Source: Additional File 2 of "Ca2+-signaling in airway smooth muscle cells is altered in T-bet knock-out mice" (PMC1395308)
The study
The authors cut thin lung slices from T-bet knock-out mice (used as an asthma model) and wild-type Balb/C mice, and measure airway contraction and calcium in single airway smooth muscle cells (ASMC).

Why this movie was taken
It illustrates calcium imaging of ASMC within a slice given acetylcholine. The opening title card says 100 nM acetylcholine, 5x speeded up. Slices about 100 µm thick were loaded with the calcium dye Fluo-4 (brighter when calcium rises) and imaged by two-photon microscopy. Single greyscale panel. In the paper's matching figure, ASMC in the bronchial wall are separated from the airway lumen by epithelial cells; nothing is labelled in the movie frame seen. Genotype is not stated. Images were usually taken at 1 frame/s (10 frames/s for some recordings); the rate for this movie, the moment of addition and the scale are not given.

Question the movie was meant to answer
Does Fluo-4 fluorescence in ASMC change after acetylcholine is added, and if so, when, where and in what pattern?

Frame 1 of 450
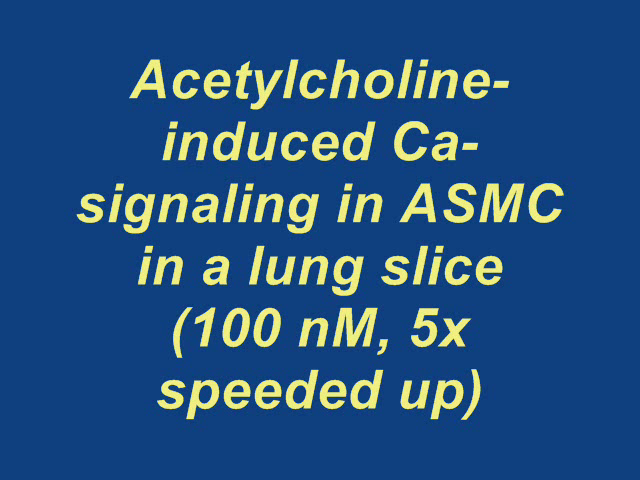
The system is the wall of a small mouse airway, kept alive in a lung slice about 100 µm thick. Epithelial cells line the lumen, and beneath them airway smooth muscle cells lie in bundles that narrow the airway when they shorten. In life, parasympathetic nerves release acetylcholine onto this muscle; here the drug in the bath takes their place. From other work, acetylcholine acts mainly on muscarinic M3 receptors, which through Gq and phospholipase C generate IP3. IP3 opens calcium channels in the sarcoplasmic reticulum, and calcium with calmodulin then activates myosin light chain kinase, so that myosin pulls on actin. In mouse airway slices the calcium rise often becomes repeated oscillations or waves, whose frequency helps set the force, while pumps refill the store between releases.

The experiment asks whether 100 nM acetylcholine, a modest dose, triggers such signals, in which cells and in what rhythm. Fluo-4 reports cytosolic calcium by brightening, though contraction could also shift cells through the thin optical plane and mimic a change.

No tissue is visible yet: this frame is only the title card, giving the agonist, dose and fivefold speed, so the resting calcium and tone of the muscle remain unknown.

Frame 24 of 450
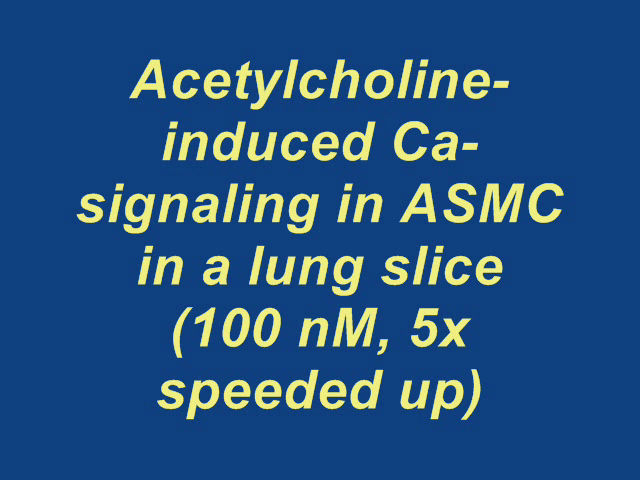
The airway muscle has not yet come into view: the title card is still showing, so this interval carries no information about calcium, tone or the response to acetylcholine. No physiological time should be counted against these frames, and any delay between adding the drug and the first calcium rise can only be judged once the tissue appears.

When it does, the first thing to establish is the resting state of the smooth muscle cells. Cells with steady, low Fluo-4 signal would make a later rise easy to assign to acetylcholine, whereas cells already flashing would point to spontaneous store release or to drug that had arrived before the recording began.

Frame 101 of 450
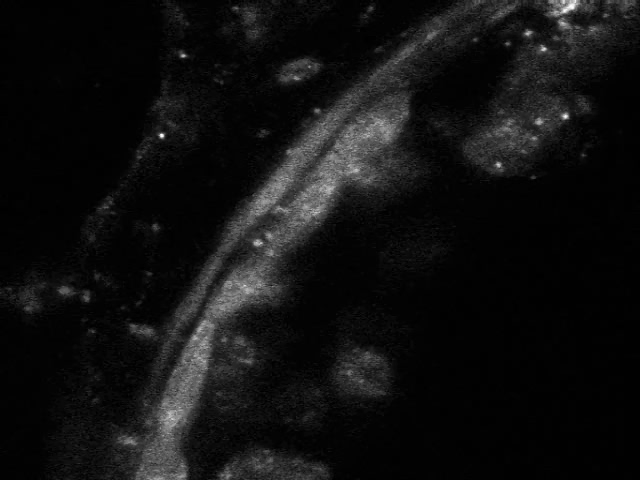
The airway wall is now in view, and its muscle appears to lie lengthwise along the curve, an arrangement that lets shortening cells pull the wall inward. The long, smooth, narrow strip on the convex side has the shape expected of a smooth muscle cell or bundle. A dark seam separates it from a broader, irregular strip on the concave side, which could be more muscle or the base of the epithelium. The rounded, dimmer cells beyond are probably epithelial, which would put the lumen on that side. The sparse, speckled tissue opposite is probably adventitia or alveolar wall.

Both strips carry moderate Fluo-4 signal along much of their length, with no sharp wave front. That would suit resting calcium, but one frame cannot rule out a phase between oscillations, and whether acetylcholine has arrived is unknown. Brightness differences between cells may reflect dye loading, and the fixed-looking bright specks may be dye trapped in organelles or autofluorescence.

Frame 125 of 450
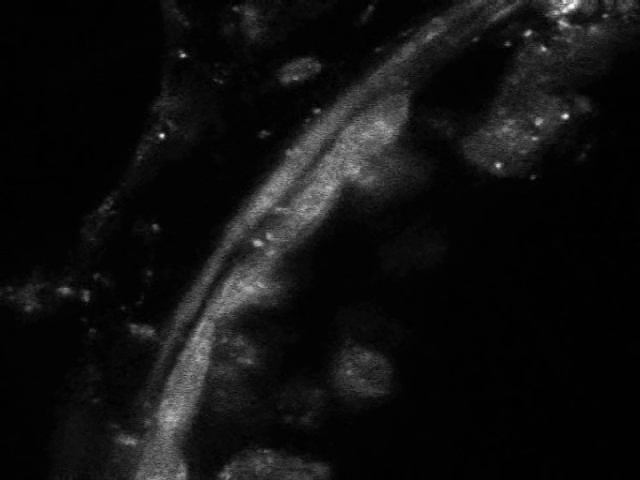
The muscle appears to be at rest: neither strip shows a clear calcium rise, travelling wave or repeated flash, and the wall holds its curve without visible shortening. Fluo-4 signal stays moderate along both strips, as it does in the rounded cells on the presumed luminal side. This steadiness makes the earlier alternative, a quiet phase between oscillations, less likely, though a slow rhythm could still outlast the interval.

Underneath, pumps in the sarcoplasmic reticulum and plasma membrane are probably balancing calcium leak, with too little IP3 to trigger coordinated release. Either acetylcholine has not yet reached these cells or their response has not begun; the frames cannot tell which. Slightly clearer strands at the far upper end of the outer strip, and small changes in texture in the inner strip, more likely reflect a slight focus shift or noise than a local calcium signal. The bright specks stay in place, consistent with trapped dye or autofluorescence.

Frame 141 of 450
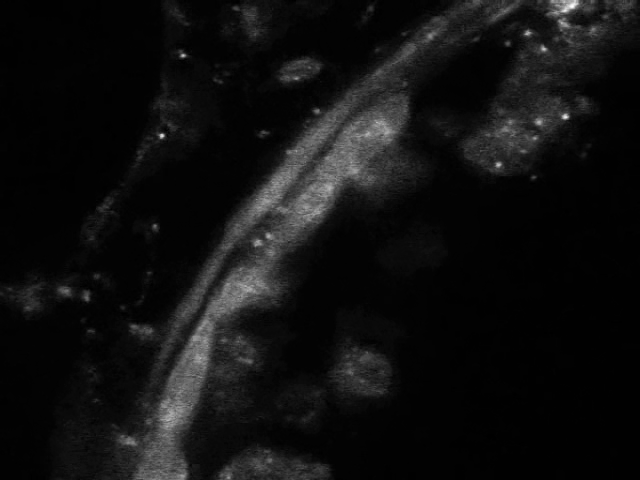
The airway muscle still appears to be at rest: the slender outer strip shows no sustained Fluo-4 rise, travelling wave or repeated flash, and the wall neither bends nor moves inward. The longer quiet baseline makes ongoing spontaneous oscillations in these cells less likely, and it will make a later calcium rise easier to assign to acetylcholine. The frames still cannot show whether the drug has arrived.

The cells of the inner strip now show faint oval outlines, and a rounded cell beyond it shows a dimmer centre. The gradual change without a clear overall brightening suggests a small focus shift exposing nuclei or cell borders rather than calcium release. These broad, lumpy cells look more like epithelium than muscle, so I would now favour the outer strip as the smooth muscle; the isolated rounded cells may then be epithelial cells projecting into, or shed into, the lumen.

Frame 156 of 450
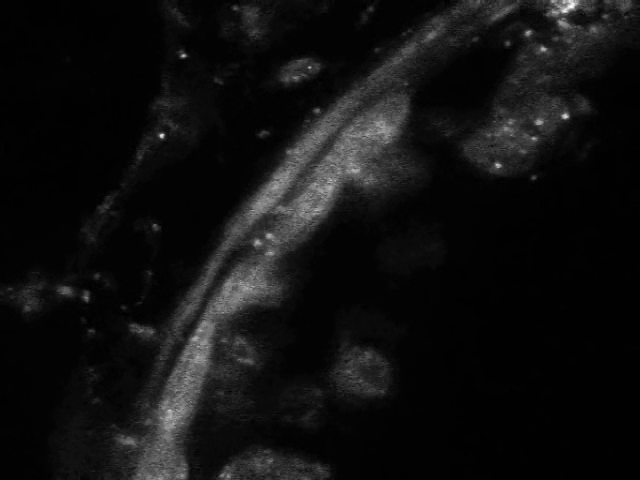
The smooth muscle still appears to be at rest. Fluo-4 signal in the slender outer strip stays at its earlier level, varying by only one or two per cent, with no wave or flash, and the wall keeps its curve. The quiet baseline therefore continues, with store release in these cells probably still below the threshold for a coordinated signal.

A few fine details flicker. The oval outlines in the inner, probably epithelial, cells fade, while a third speck beside the bright pair and another in the isolated cell outside the wall stand out briefly. Each image of this recording is held for about five movie frames, so this rests on only one or two images, and the tissue as a whole shows no matching step in sharpness or brightness. Noise, or a small organelle moving through the thin optical plane, explains it better than calcium release. A slight contraction is unlikely too, since neither a calcium rise nor any inward pull accompanies it.

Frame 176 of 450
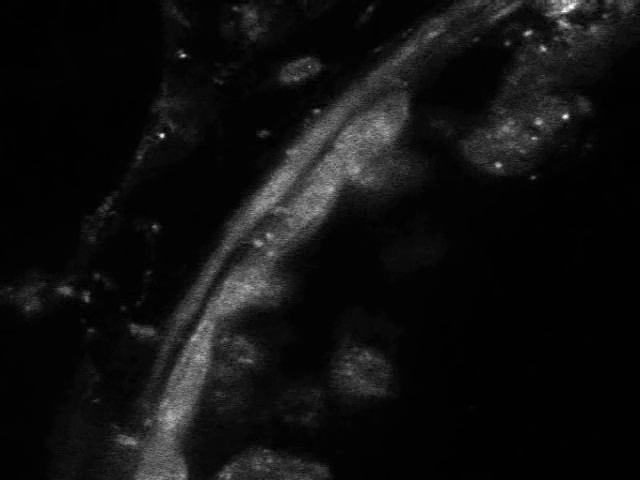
The smooth muscle has still not responded visibly: the slender outer strip keeps its Fluo-4 level, with no wave or flash running along it, and the wall holds its curve. The presumed epithelium likewise shows no lasting rise. Calcium leak and removal therefore still appear balanced, and either acetylcholine has not reached these cells in sufficient amount or IP3 production has not yet crossed the threshold for coordinated release.

The finer texture varies a little: the third speck in the inner strip weakens again, and the dim centre of the isolated rounded cell is less distinct. These changes come without overall brightening or movement and are mostly the size of image noise, with perhaps a very slow shift of the plane beneath them. The muscle's own signal is steady to one or two per cent, and that sets the level a genuine calcium signal will have to exceed.

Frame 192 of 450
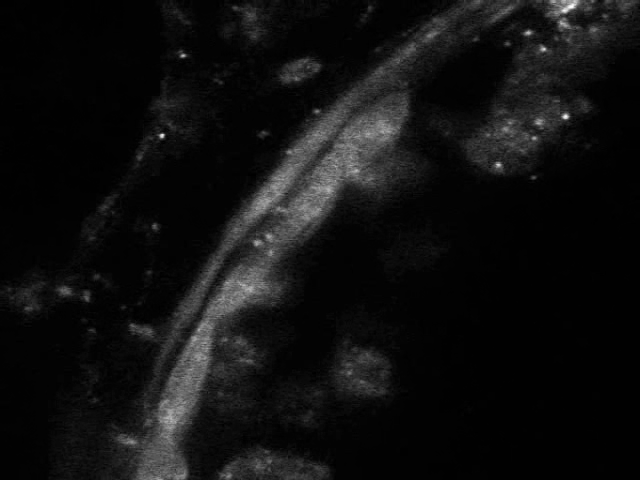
The airway wall stays quiet: the presumed smooth muscle in the slender outer strip shows no Fluo-4 rise beyond the small frame-to-frame variation already seen, no wave runs along it, and the dark seam between it and the presumed epithelium neither narrows nor bends. Because the paired bright specks and the neighbouring cells also keep their places, measurable shortening of the muscle is unlikely over this interval.

The epithelial cells and the isolated rounded cells likewise hold their signal, apart from slight variation in texture, so there is no sign that another cell type is responding ahead of the muscle. Calcium release and removal probably remain balanced in the cytosol. These frames cannot distinguish muscle that has not yet met acetylcholine from muscle in which IP3 is still building toward the release threshold, and local store events too small or brief for this imaging could go unseen.

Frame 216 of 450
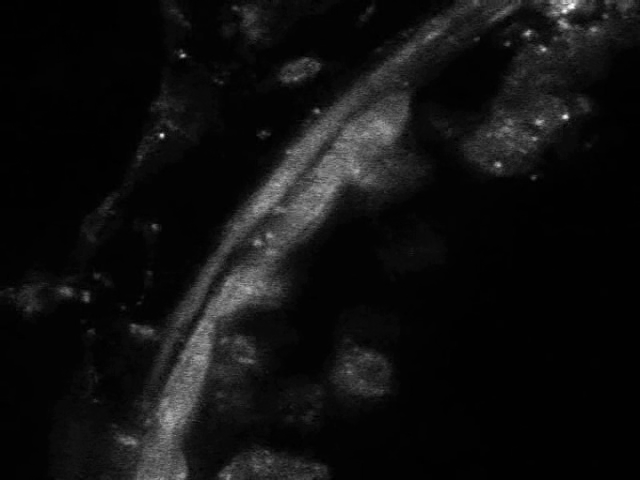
The airway muscle remains at rest: Fluo-4 signal in the slender outer strip stays within its earlier variation, with no wave or flash along its length, and the wall keeps its curve and its seam with the presumed epithelium. The paired specks hold their positions, so there is again no sign of shortening, which would be expected to follow a calcium rise if acetylcholine had engaged the contractile machinery.

The presumed epithelial cells also show no lasting rise. The third speck in the inner strip dims and partly recovers, while the isolated cell outside the wall and the rounded cell on the luminal side come to show dimmer centres with clearer rims. Because these changes span unconnected cells without general brightening, they fit the slight focus drift already described, perhaps bringing nuclei into the plane, better than store release. The muscle's calcium balance therefore probably persists, with the drug's arrival still undetermined.

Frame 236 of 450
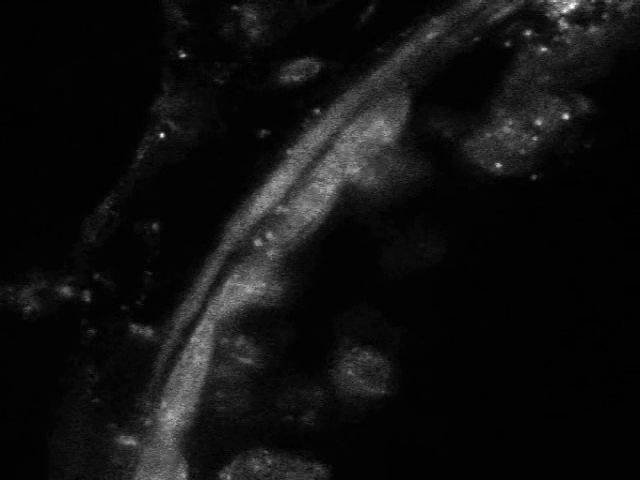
The airway muscle still shows no response that can be told apart from baseline. Fluo-4 signal in the slender outer strip stays within one or two per cent of its earlier level, no wave front or flash travels along it, and the wall, seam and paired specks hold their places, so the muscle has not measurably shortened.

Toward the end the presumed epithelium looks very slightly dimmer and its faint oval outlines are easier to see. This continues a slow, slight change of texture that separate tissues share across the baseline, so it fits the plane settling through nuclei, or mild bleaching, rather than a fall in epithelial calcium. The middle of the muscle strip stands out a little against its dimmer neighbour, but without a rise of its own. Store release therefore probably remains uncoordinated, and whether acetylcholine has arrived is still unknown.

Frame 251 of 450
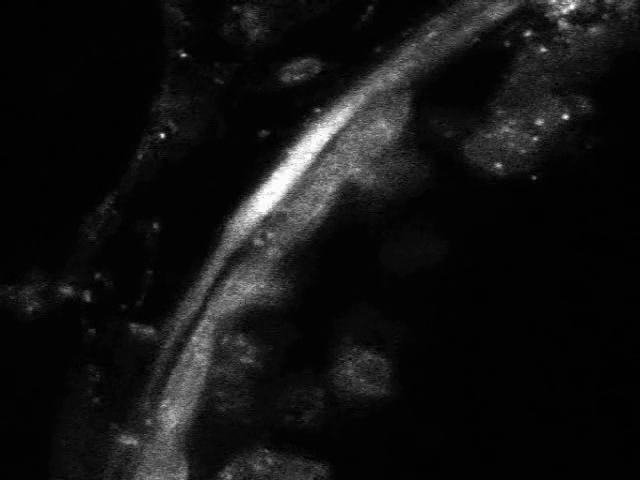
One smooth muscle cell now fires: a spindle-shaped stretch of the outer strip goes from baseline to more than twice its Fluo-4 signal between one image and the next and stays high. Its tapered ends and sharp confinement suggest a single cell, strengthening the outer strip's identification as muscle. At the same moment the inner of two thin strands in the strip's upper end also doubles, probably a second cell beside it, or an extension of the first. Focus drift cannot explain either, because landmarks keep their places and the presumed epithelium shows no comparable rise.

Acetylcholine has probably raised IP3 past the release threshold, with calcium feeding back on the IP3-gated channels to make the rise abrupt, though a spontaneous event cannot be excluded. Any wave was too fast to follow. The lower stretch is only about a fifth brighter, mostly near the active cell, and the outer upper strand has barely changed, so not all cells fire together. The seam beside the active cell looks narrower, but that cell is at the top of the recorded brightness range, so glare could explain it. No shortening is measurable yet.

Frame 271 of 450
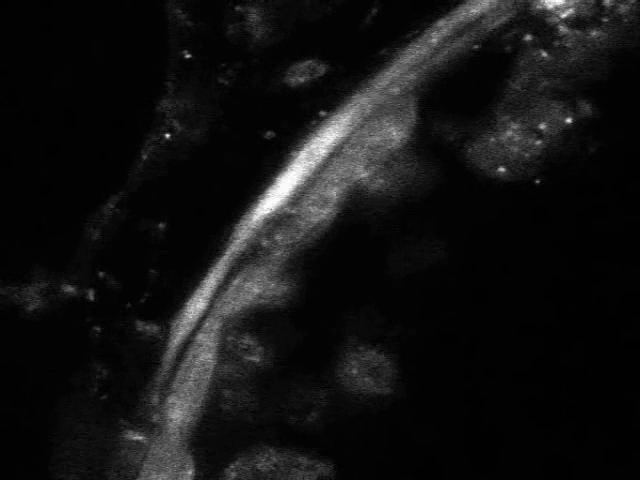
A lower smooth muscle cell, called the second cell from here, joins the response: its Fluo-4 signal nearly triples in the image after its neighbour fired and peaks at about 3.3 times baseline one image later. A dimmer gap separates the two spindles, so this looks like one cell firing after another. Gap-junction coupling could recruit the neighbour, but cells with different thresholds for acetylcholine explain the delay equally well. Late in the interval the outer strand at the strip's upper end fires in turn, rising about 1.7-fold. The presumed epithelium shows no comparable rise.

The second cell falls back faster than the first, whose lower half stays near the top of the recorded brightness range before easing. Fast rise and slower fall suit store release followed by pumping, with entry or continued release delaying recovery.

The muscle now probably contracts. Landmarks that had stayed still throughout the baseline move toward the lumen within a few images of the first calcium rise, and by the end those flanking the wall are about 1% closer together along it. Drift or rotation cannot do that, although tilt could contribute; the paired specks fade as tissue leaves the plane.

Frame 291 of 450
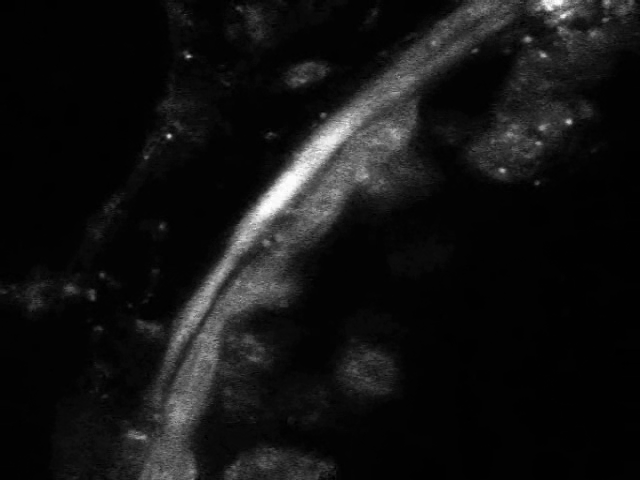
The first smooth muscle cell releases calcium a second time: after its Fluo-4 signal fades over the first two-thirds of the interval, it brightens again between one image and the next and stays high to the end. The second rise starts well above baseline and is strongest in its lower half. A wave direction cannot be resolved. The inner strand at the strip's upper end also climbs again, while the outer strand there falls from its first peak.

The second muscle cell shows no comparable rise and stays below its earlier level, so the cells are not synchronised. The presumed epithelium does not brighten, and a focus change would explain a jump confined to muscle poorly.

This fits the start of an oscillation, in which sustained IP3 probably reopens store channels once they recover from inactivation and pumps partly refill the store. Two rises do not establish a rhythm, and pulsed calcium entry could contribute. Contraction probably continues: the landmarks flanking the wall move still closer together, to about 1.5% below their resting distance.

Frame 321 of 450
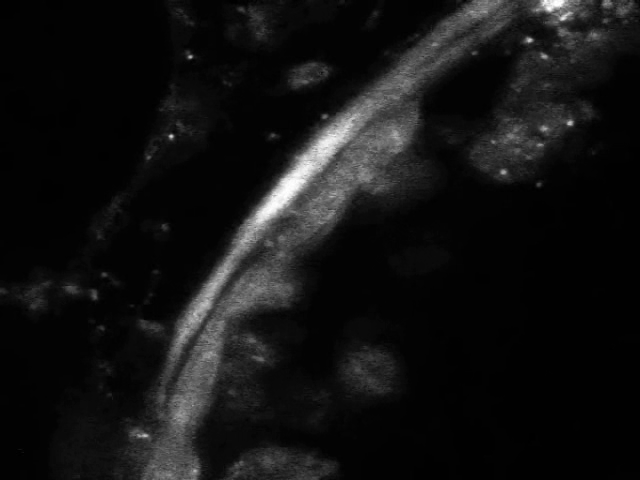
The first smooth muscle cell holds its calcium raised instead of returning to rest: after peaking early in the interval, its Fluo-4 signal falls only slightly, staying at about twice baseline. It brightens a little again toward the end, which could be a small third release but is too weak to count.

The second muscle cell releases calcium again, reaching about 2.5 times baseline some ten to fifteen movie frames in, after the first cell's second rise, then fading until the end. Both cells have therefore responded twice, with the second cell lagging each time. That order fits weak coupling or a higher threshold in the second cell, but two rounds cannot separate them. The outer strand at the upper end also rises weakly, peaking only at the end, as if on its own schedule.

Continued IP3 production probably keeps store release, perhaps with entry, close to the rate of pumping, giving small oscillations on a raised baseline. The presumed epithelium shows no comparable rise. Landmarks along the wall have now closed by about 2% since rest, so slow contraction probably continues.

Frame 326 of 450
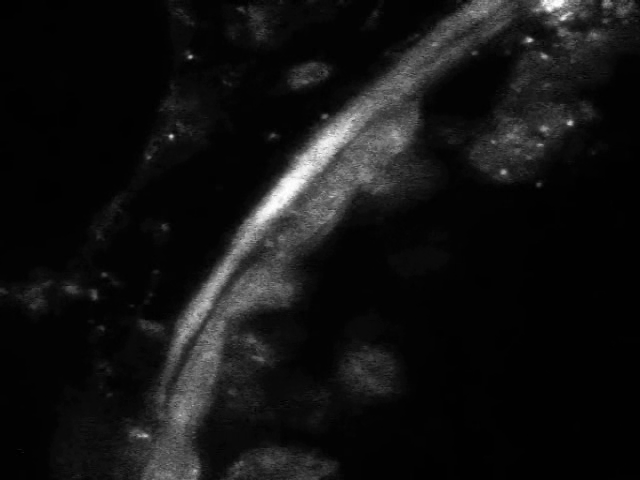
The system cannot be followed further over these five movie frames, because the recording holds a single image throughout. The apparent stillness of the muscle is therefore not a measurement of steady calcium or of a held contraction, and the slight brightening of the first cell at the end of the last interval can be neither confirmed nor dismissed as a third release.

What the held image does show is the state reached so far: the first smooth muscle cell still well above baseline and strongest in its lower half, the second at a moderate level after its recent release, the presumed epithelium without a comparable rise, and the wall in the position it had moved to. With fivefold playback, an image held for about five movie frames fits the usual one image per second, so a calcium change faster than about a second could pass unseen between images.

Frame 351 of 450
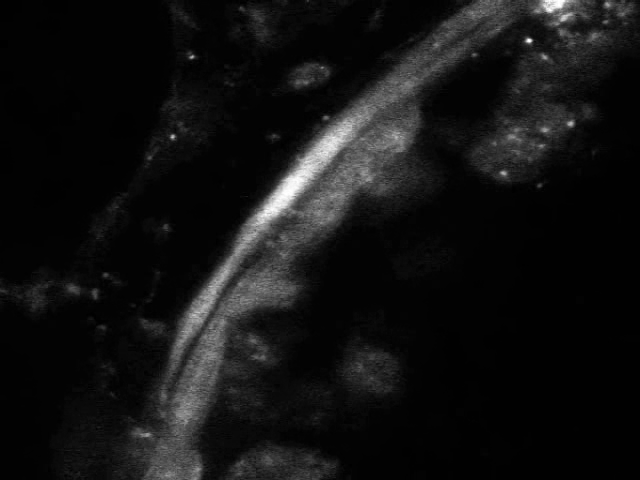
The second smooth muscle cell releases calcium a third time. Its Fluo-4 signal climbs over the first ten movie frames to about 2.5 times baseline, as high as its previous release, then falls back by the end. The peak comes about 30 movie frames after the last, the first hint of a regular rhythm in which the store refills and IP3-gated channels recover between releases.

The first cell shows no matching spike. Its signal stays at nearly twice baseline, strongest in the lower half. This second elevation has outlasted the first, which favours a plateau over the top of another oscillation; the brightening I considered a possible third release has not developed. IP3-driven release, probably with calcium entry to replace what is pumped out, would explain such balance, but the frames cannot separate the sources. The presumed epithelium shows no rise.

The wall looks slightly more angular at the active cell's lower tip, and landmarks flanking it keep closing, now more than 2% nearer than at rest. Muscle pull is the likely cause, though the fading paired specks show that tissue is also leaving the plane.

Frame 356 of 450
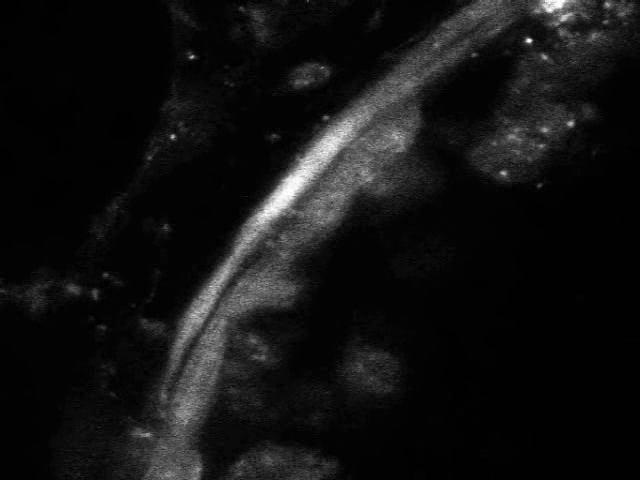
These five movie frames again hold one image, so no new calcium or movement information arrives. The muscle's apparent stillness here is not evidence for a steady plateau, nor does the wall's unchanged angle show a held contraction or a halt in shortening.

The held image shows the first smooth muscle cell still well above baseline and strongest in its lower half, and the second at a moderate level between releases. The presumed epithelium shows no comparable rise. The angle at the first cell's lower tip is that of the last interval's final image, so its persistence can be judged only from later images. A contracting spindle pulling against a slacker neighbour could produce such an angle, and so could tissue moving through the plane.

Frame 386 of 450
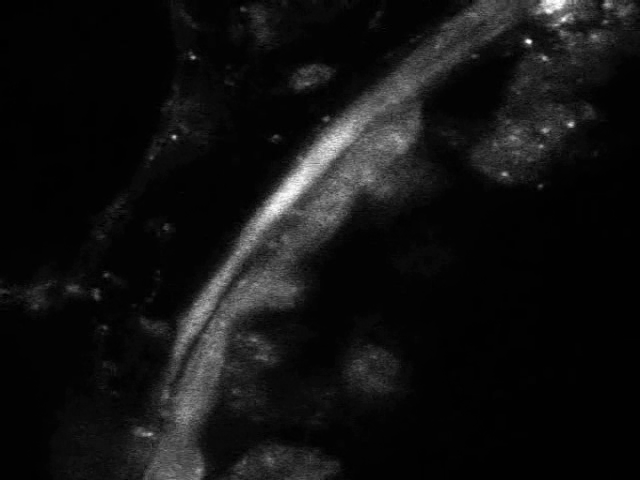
The second smooth muscle cell releases calcium a fourth time: its Fluo-4 signal rises over about the first 15 movie frames to about 2.5 times baseline, as strong as its previous releases, and then falls to slightly below where it began. The peak follows the last by about 35 movie frames, close to the previous spacing, so a slow oscillation is becoming likely.

The first cell shows no matching rise, which weakens the idea that the second simply follows it through coupling. It comes off its plateau slowly, easing down along the spindle but staying well above baseline. Removal by pumps is probably beginning to exceed release and entry, as IP3 output or the store's content falls. The outer strand at the upper end also rises weakly and fades, peaking before the second cell does.

The presumed epithelium shows no rise. The angle at the active cell's lower tip softens slightly, but the landmarks flanking the wall do not move apart again; they close very slightly further, so the contraction appears held, with no sign of relaxation.

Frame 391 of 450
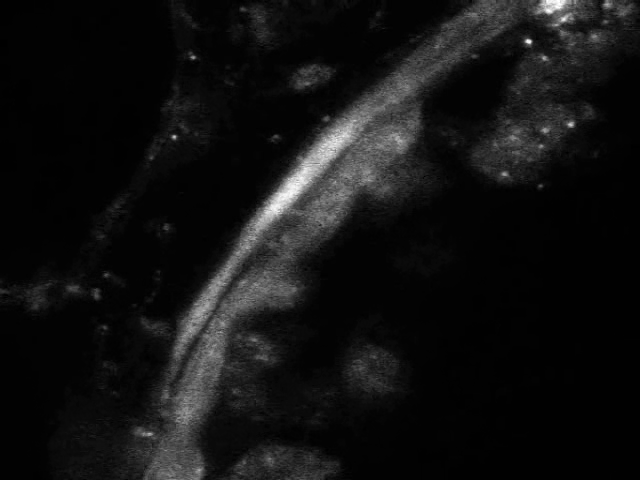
Nothing new about the muscle can be read here, because one image is held throughout these five movie frames. The first smooth muscle cell's slow decline can therefore be neither followed nor said to have paused, and the second cell has no chance to show the start of another release.

The held image catches the cells in different phases. The first remains well above its resting level, brightest in the lower half of the spindle, while the second sits near the low point between releases, though still at almost twice its own baseline. Its calcium thus does not return to rest between pulses, which suggests that release or entry continues between them. The presumed epithelium shows no comparable rise, and the wall is in the inward position it had reached.

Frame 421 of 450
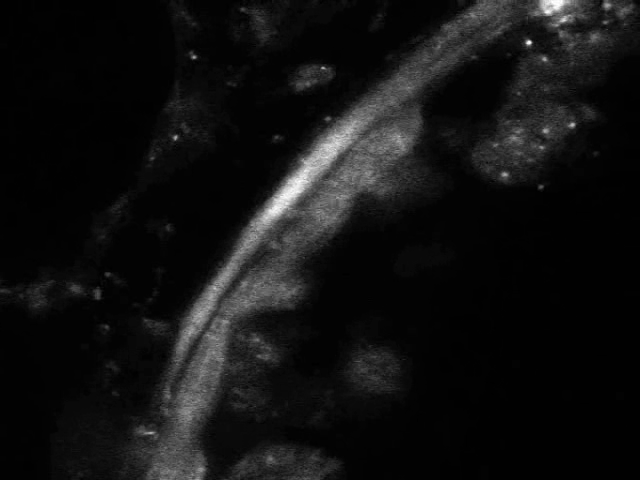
The second smooth muscle cell releases calcium again, its fifth rise. Its Fluo-4 signal climbs over the first 5 to 10 movie frames to about 2.4 times baseline, then fades to its starting level. The peak comes about 30 movie frames after the last, the third successive interval of 30 to 35, which now makes a slow, fairly regular oscillation the best reading, with the store refilling and IP3-gated channels recovering between releases.

The first cell shows no matching spike and stays nearly level, well above baseline, so supply and removal are close to balance. The outer strand at the upper end gives its own weak rise, peaking slightly after the second cell. Under the same bath, one cell holds a plateau while others pulse at their own times, which favours differences in receptors, IP3 or stores over tight coupling.

The presumed epithelium shows no calcium rise. Landmarks flanking the wall close very slightly further, to nearly 3% below their resting distance, so the muscle probably keeps its tension while the first cell's calcium remains below its peak.

